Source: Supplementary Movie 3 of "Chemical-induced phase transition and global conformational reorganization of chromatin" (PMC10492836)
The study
The authors treat cells and purified material with small chemicals, including the anticancer drug adriamycin (doxorubicin), which is known to bind chromatin, and use microscopy and sequencing to ask whether the physical state and organisation of chromatin are affected.

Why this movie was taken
It is a cell-free test. Native chromatin fragments (DNA plus its associated proteins) were released from U2OS cell nuclei by micrococcal nuclease. A drop of this chromatin on a glass-bottom dish was mixed with adriamycin (1.5 mg/ml as given in the methods), without added magnesium, and imaged straight away. The view is greyscale and appears to be transmitted light, with no fluorescent marker; there are no intact cells. The main field fills the frame; red and blue boxes mark areas that appear enlarged in the matching insets at right, and box positions can change during the movie. The printed clock runs from 00:00 to 20:18, apparently min:s; the methods state imaging for 20 min, one image every 30 s. No scale bar is visible in the frames seen.

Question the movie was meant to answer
Does the appearance of the purified chromatin solution change over time after adriamycin is added, and if so, how?

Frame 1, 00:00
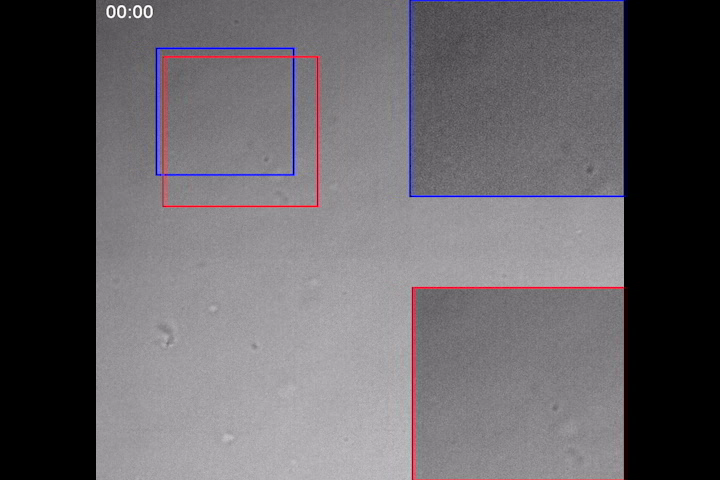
The system is chromatin taken out of the cell: nucleosomes, each with DNA wrapped around a histone octamer, cut from U2OS nuclei by micrococcal nuclease, which cleaves the linker DNA between them. Fragments of one to several nucleosomes still carry their native histones and probably other bound proteins. Two forces set their behaviour. The negatively charged DNA makes fragments repel one another, while positively charged histone tails and linker histone can bridge them. In other work, magnesium screens the repulsion and lets chromatin condense. Here none is added, so the test is whether adriamycin can shift that balance itself. The drug's flat rings slide between DNA base pairs and its amino sugar carries a positive charge, so it could promote association; it can also loosen or evict histones, which could expose DNA and free histones to new contacts. With no living cell or ATP supply, any change should reflect physical chemistry rather than signalling.

At 00:00 the chromatin appears mostly dispersed: the solution is nearly featureless in both enlarged areas, as expected for fragments far too small for transmitted light to resolve. The few scattered specks could be debris or early aggregates; without a pre-drug frame, I cannot say which.

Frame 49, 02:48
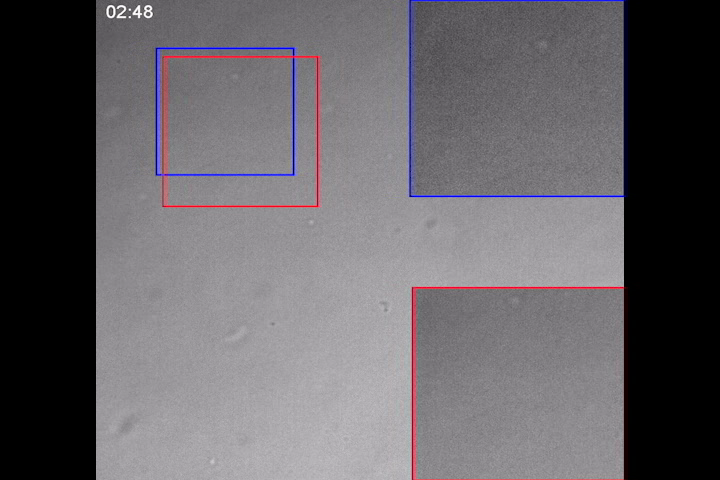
The chromatin remains dispersed at the scale this microscope can resolve: almost three minutes in, the solution is still nearly featureless and the number of visible particles has not clearly risen. In other work, adriamycin intercalates into accessible DNA within seconds to minutes, so many fragments have probably already bound drug where mixing is complete. If so, binding alone does not immediately produce visible condensation. Fragments may be joining into clusters too small to see, or histones may be loosening first; neither can be tested here.

The scattered particles, including a curved, elongated one, drift and pass in and out of focus, so they are suspended in the liquid rather than stuck to the glass. The curved one changes outline as it drifts, which tumbling and defocus could explain, and it shows no steady growth. These particles therefore look more like pre-existing debris or clumps than products of a drug response, though early aggregates remain possible.

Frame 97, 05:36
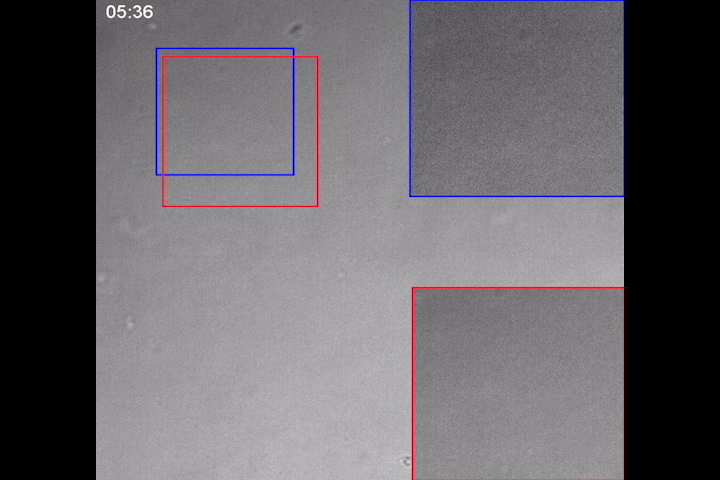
The chromatin still shows no visible condensation more than five and a half minutes in: both enlarged areas remain nearly featureless, and the number of suspended particles has not risen. Individual particles drift away or out of focus and others replace them, so this is turnover rather than growth. One near the edge of the field stays in view for over a minute, changing outline without clearly enlarging. Nothing is accumulating in the focal plane, as visible clumps formed throughout the drop probably would if they were settling in quantity.

The continued quiet makes rapid, bulk precipitation on drug contact unlikely here. A slower route remains possible: drug-bound fragments may need to lose or rearrange histones, or form clusters large enough to keep growing, before light can detect them. Slow mixing could also delay the response locally. Equally, the drug may not condense this chromatin at all; without an untreated control here, these frames cannot decide.

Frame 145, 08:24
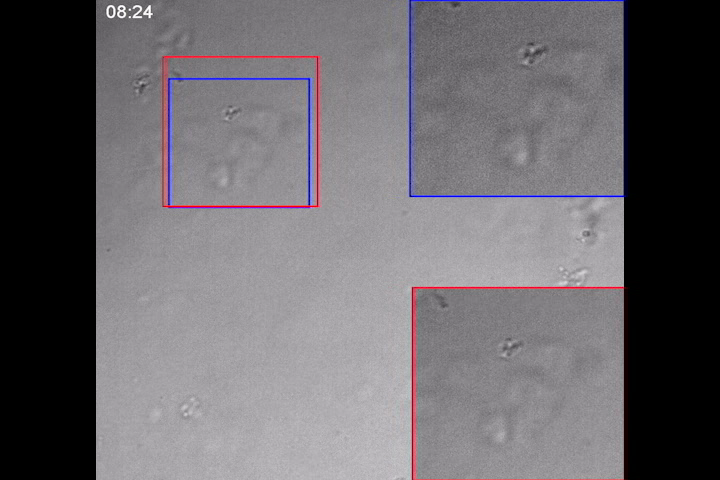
The chromatin solution now contains visible clustered material, the first change beyond the earlier turnover of specks. A loose granular cluster appears by 06:18, larger ones follow from 07:00, and by 08:24 several are in view at once, including in the enlarged areas, which were nearly empty before. Blurred shadows precede and surround the sharp clusters, so more material lies above or below focus. One cluster drifts steadily from 07:00 to 08:24, sharpening without clear enlargement; flow or settling therefore delivers at least some clusters already formed.

The delay fits the slower route: drug-bound fragments probably lose mutual repulsion, or expose sticky DNA and histones, and join until large enough to see and sink. The clusters look like irregular assemblies of small grains, not smooth, rounding droplets, suggesting that grains stick without readily fusing. Drug self-aggregation, or older clumps carried in by flow, remains possible, because nothing here labels DNA.

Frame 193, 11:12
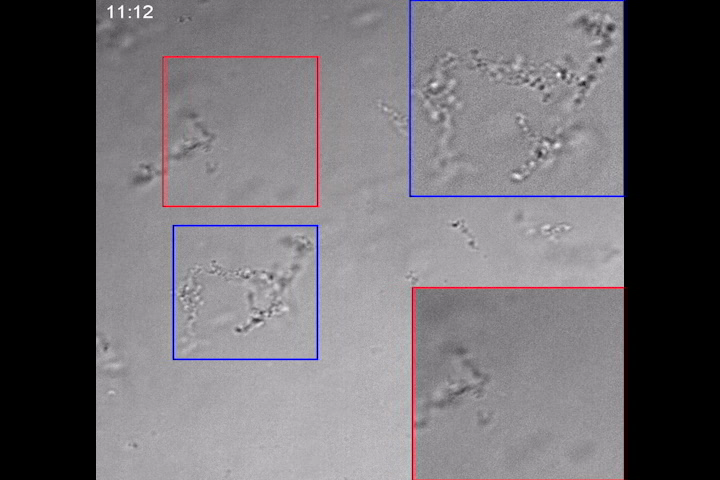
The chromatin material now appears as extended, branched networks rather than compact clusters, and in-focus material covers at least three times more of the field than at 08:24. In the tracked area, the faint shadows stay blurred through 09:27, sharpen into beaded strands by 09:48, and by 10:30 form arms around a partly enclosed gap. The arms drift together and roughly keep their arrangement, so many are probably physically linked. Much of this assembly was evidently already present out of focus; its apparent expansion therefore cannot be read as growth. A second branched aggregate drifts into the fixed reference area and then blurs, while shorter chains appear elsewhere.

Such open, grainy branching is expected when clusters stick on contact and then rearrange too slowly to compact; in other work, solid-like chromatin globules do not merge on contact but build three-dimensional networks (PMC8557566). Drug-bound fragments could do this if adriamycin weakens DNA repulsion, or if loosened histones bridge neighbouring DNA. No grains visibly fuse or round up, which favours a solid- or gel-like association over liquid droplets. Drug precipitates, or long, incompletely digested chromatin, remain alternatives.

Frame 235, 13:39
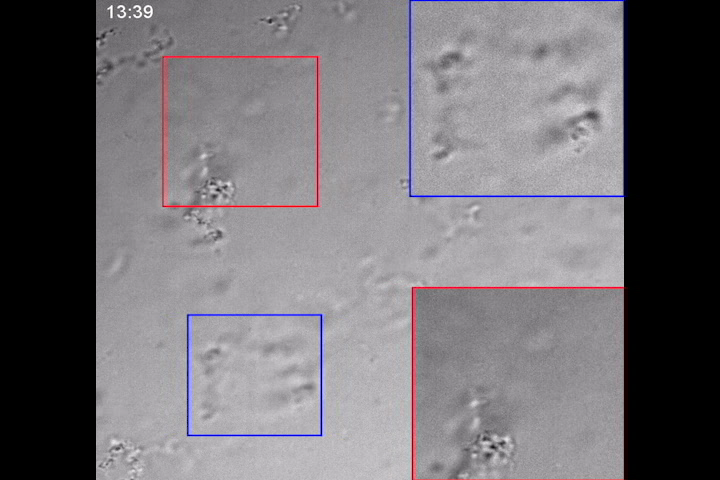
The large chromatin assembly behaves as one connected, three-dimensional, solid-like body moving through the focal plane. Its upper arm blurs while the lower end of the opposite arm sharpens by 11:54. The diagonal arm then fades by 12:36, and nearly everything is blurred by 13:39. Because the parts blur in turn while the layout around the gap persists, this is probably passage through focus rather than dissolution. Its shadow was bright before it sharpened and is dark now, which fits one-way travel through the plane, by settling or focus drift. Over these minutes the gap neither closes nor rounds, which strengthens the case for grains held by lasting contacts, plausibly drug-weakened DNA repulsion plus histone bridging, over fusing droplets.

In the fixed area, the branched aggregate that blurred earlier has not left. It drifts on as dark streaks, and from 12:36 granular material sharpens over and beside these, becoming a dense cluster with a trailing chain by 13:39. This is probably another layer of the same body, or a neighbour landing on it. A branched strand and another cluster do come into focus near the field edges. The condensed state is therefore widespread, but new assembly cannot be separated from transport, and the aggregates' chromatin content is still unproven.

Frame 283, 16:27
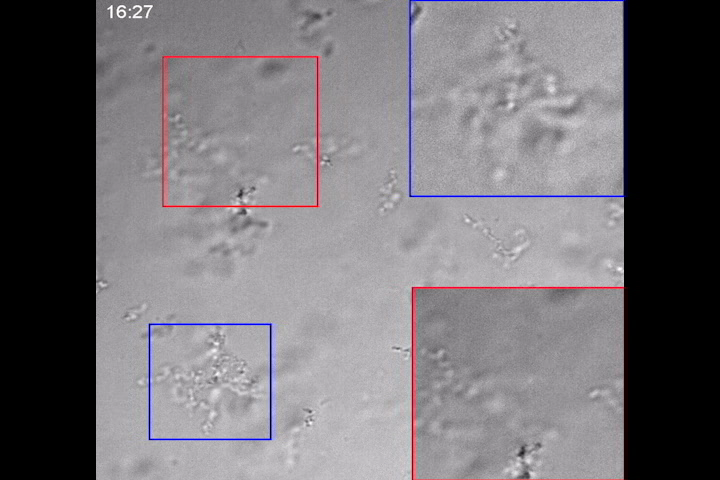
The drug-treated chromatin remains condensed into loose granular aggregates, and its sideways drift has almost stopped. The earlier gapped assembly fades but does not leave: its dark outline stays nearly in place from 14:21 to 15:24, creeping about 1% of the field height per minute, against roughly 11% per minute between 08:24 and 11:12. It may have come to rest on the glass or on other material, or the flow in the drop may have died down. From 15:03 a broad branched cluster sharpens over one corner of this outline, and a small granular chain sharpens along its far edge. They hold their places relative to the shadow, so they are probably upper parts of the same assembly or bodies that landed on it.

Near the edge of the field, a beaded chain with a hooked end resolves by 15:03 and keeps its straight arm and hook through 16:27. A liquid thread would tend to retract or bead up, so lasting contacts, perhaps drug-weakened DNA repulsion plus histone bridging, probably hold these grains. In the fixed area, the cluster's upper end sharpens while its lower chain later blurs, as expected for a tilted aggregate crossing focus. In-focus material now covers more of the field than at 13:39, but transport, continued assembly and drug precipitation remain unresolved.

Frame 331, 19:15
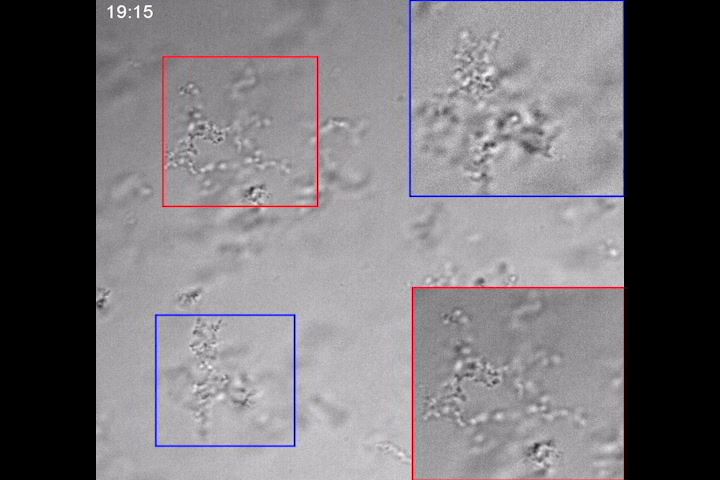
The drug-treated chromatin now persists as large, open, three-dimensional networks. The broad tracked cluster keeps its central mass, side arms and lower stalk as different parts sharpen; its left arm then fades from 18:33 while the upper column and stalk stay resolved. I read this as a tilted body crossing focus (the main field gives the timing, because its enlargement seems to lag). In the fixed area, faint grains sharpen almost in place into beaded branches around an open gap, beside a dense cluster that stays nearby. Slow settling of preformed material could explain this; continued grain capture could contribute.

The hooked chain seen earlier changes outline by 17:09, so its constancy was temporary; tumbling or bending could explain that. No strand visibly retracts into a sphere and no gap rounds up, consistent with lasting, perhaps flexible, contacts through drug-bound DNA and histones. Overall, a nearly clear solution has given way to solid- or gel-like aggregates, but their composition and drug dependence need DNA labelling and controls without drug or chromatin.

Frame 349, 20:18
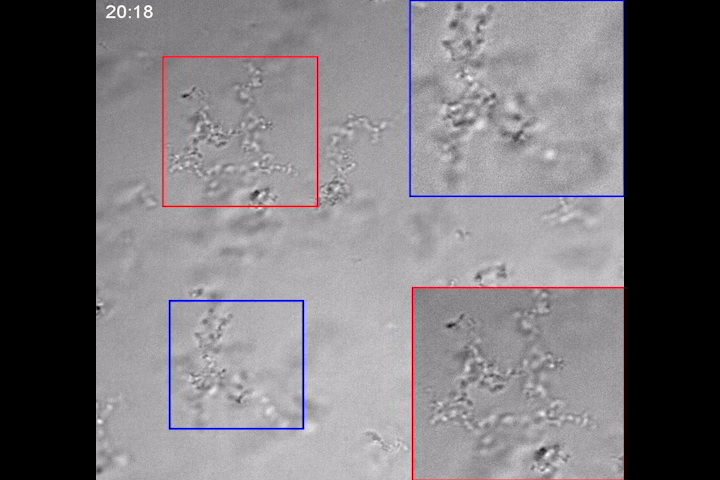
The condensed chromatin ends the movie as open, branched networks that hold their architecture while more of each body comes into focus. In the fixed area, the right-hand branches and upper arm sharpen by 19:57, revealing a beaded span to the left-hand cluster; the layout then barely changes through 20:18. Faint strands already marked this half at 19:15, so focus is the likelier explanation, although a new contact at the span is possible. Beside it, a blurred body resolves into a granular cluster with a bent chain. The tracked aggregate keeps its column and side cluster while its lower stalk blurs.

The open gaps persist without rounding, so grains probably remain held by lasting drug-DNA and histone contacts, with little compaction over this minute. The movie therefore shows a nearly clear solution becoming populated by solid- or gel-like aggregates, rather than visibly fusing droplets. It does not establish that adriamycin caused this, or how much of the material is chromatin.

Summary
The system is nuclease-released chromatin: nucleosome fragments whose DNA charges repel one another, while histone tails can bridge them. With no cell or ATP supply, physical chemistry must drive any change. Adriamycin intercalates into DNA and is positively charged, so it could weaken repulsion or loosen histones and expose sticky DNA; in other work, anthracyclines bind linker DNA and cause chromatin to unfold and aggregate (PMC3445590).

From 00:00 to 05:57 the solution stayed nearly clear, with only a few drifting specks. A loose granular cluster appeared by 06:18, and several were in view by 08:24. By 10:30 beaded strands formed a branched assembly around a gap, which kept its layout while passing through focus. In-focus material rose at least fifteenfold between 05:57 and 11:12, then changed little until about 14:21. By then sideways drift had nearly stopped, and the gapped assembly remained as a dark outline over which new granular clusters sharpened. In-focus material then grew another two- to threefold by 20:18, as open networks sharpened almost in place without visibly compacting. Grains probably joined through lasting contacts, then drifted and settled in layers; the movie cannot separate assembly from transport.

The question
Yes, the solution's appearance changes: a nearly clear liquid becomes populated by irregular, granular, branched aggregates. The movie answers this descriptive question clearly. The frames at 00:00 and 05:36 show the dispersed state, 06:18 to 08:24 the onset, 10:30 to 11:12 large networks, and 16:27 and 20:18 their persistence and spread. The aggregates look solid- or gel-like, since no grains visibly fuse and no gaps round up, although shape alone does not measure material state.

The movie answers only partly how the change arises. Without untreated, drug-only or DNA-labelled samples, it cannot show that adriamycin caused the aggregation or that the aggregates are chromatin, and movement through focus prevents growth measurements. A companion movie of linker histone H1 mixed with adriamycin shows similar branched clusters carrying both signals, which makes H1 a plausible partner here but does not show that it acts in this sample.

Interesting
First, visible aggregates appear only after about six minutes. This could reflect slow cluster growth, histone rearrangement, settling or delayed mixing. The delay is clear in this focal plane; its cause is uncertain. The tracked assembly's shadow turns from bright to dark as it crosses focus and then stays put, which favours settling, though focus drift could mimic the crossing. Light scattering during rapid mixing, at several drug and chromatin concentrations, with histone release measured alongside, would separate these.

Second, the aggregates are open, beaded networks. This suggests that clusters stick on contact and rearrange too slowly to compact, as solid-like chromatin globules do in other work (PMC8557566). I am confident of the shape, moderately of the mechanism. A stiff-looking network can still exchange drug: in the companion H1-adriamycin condensates, most of the bleached drug signal returns within about nine minutes. Labelled DNA and histones, with photobleaching recovery and three-dimensional imaging, would test composition and mobility here; drug-only and fully digested samples would test drug precipitation and long-fibre scaffolds.

Third, a hooked chain drifts with its shape kept from 15:03 to 16:27, then changes outline by 17:09. Its contacts may be lasting yet flexible, but tumbling could explain the change; my confidence is low. Fast volumetric imaging and optical-tweezer stretching could distinguish bending from rotation, and salt or DNase treatment could identify the bonds.

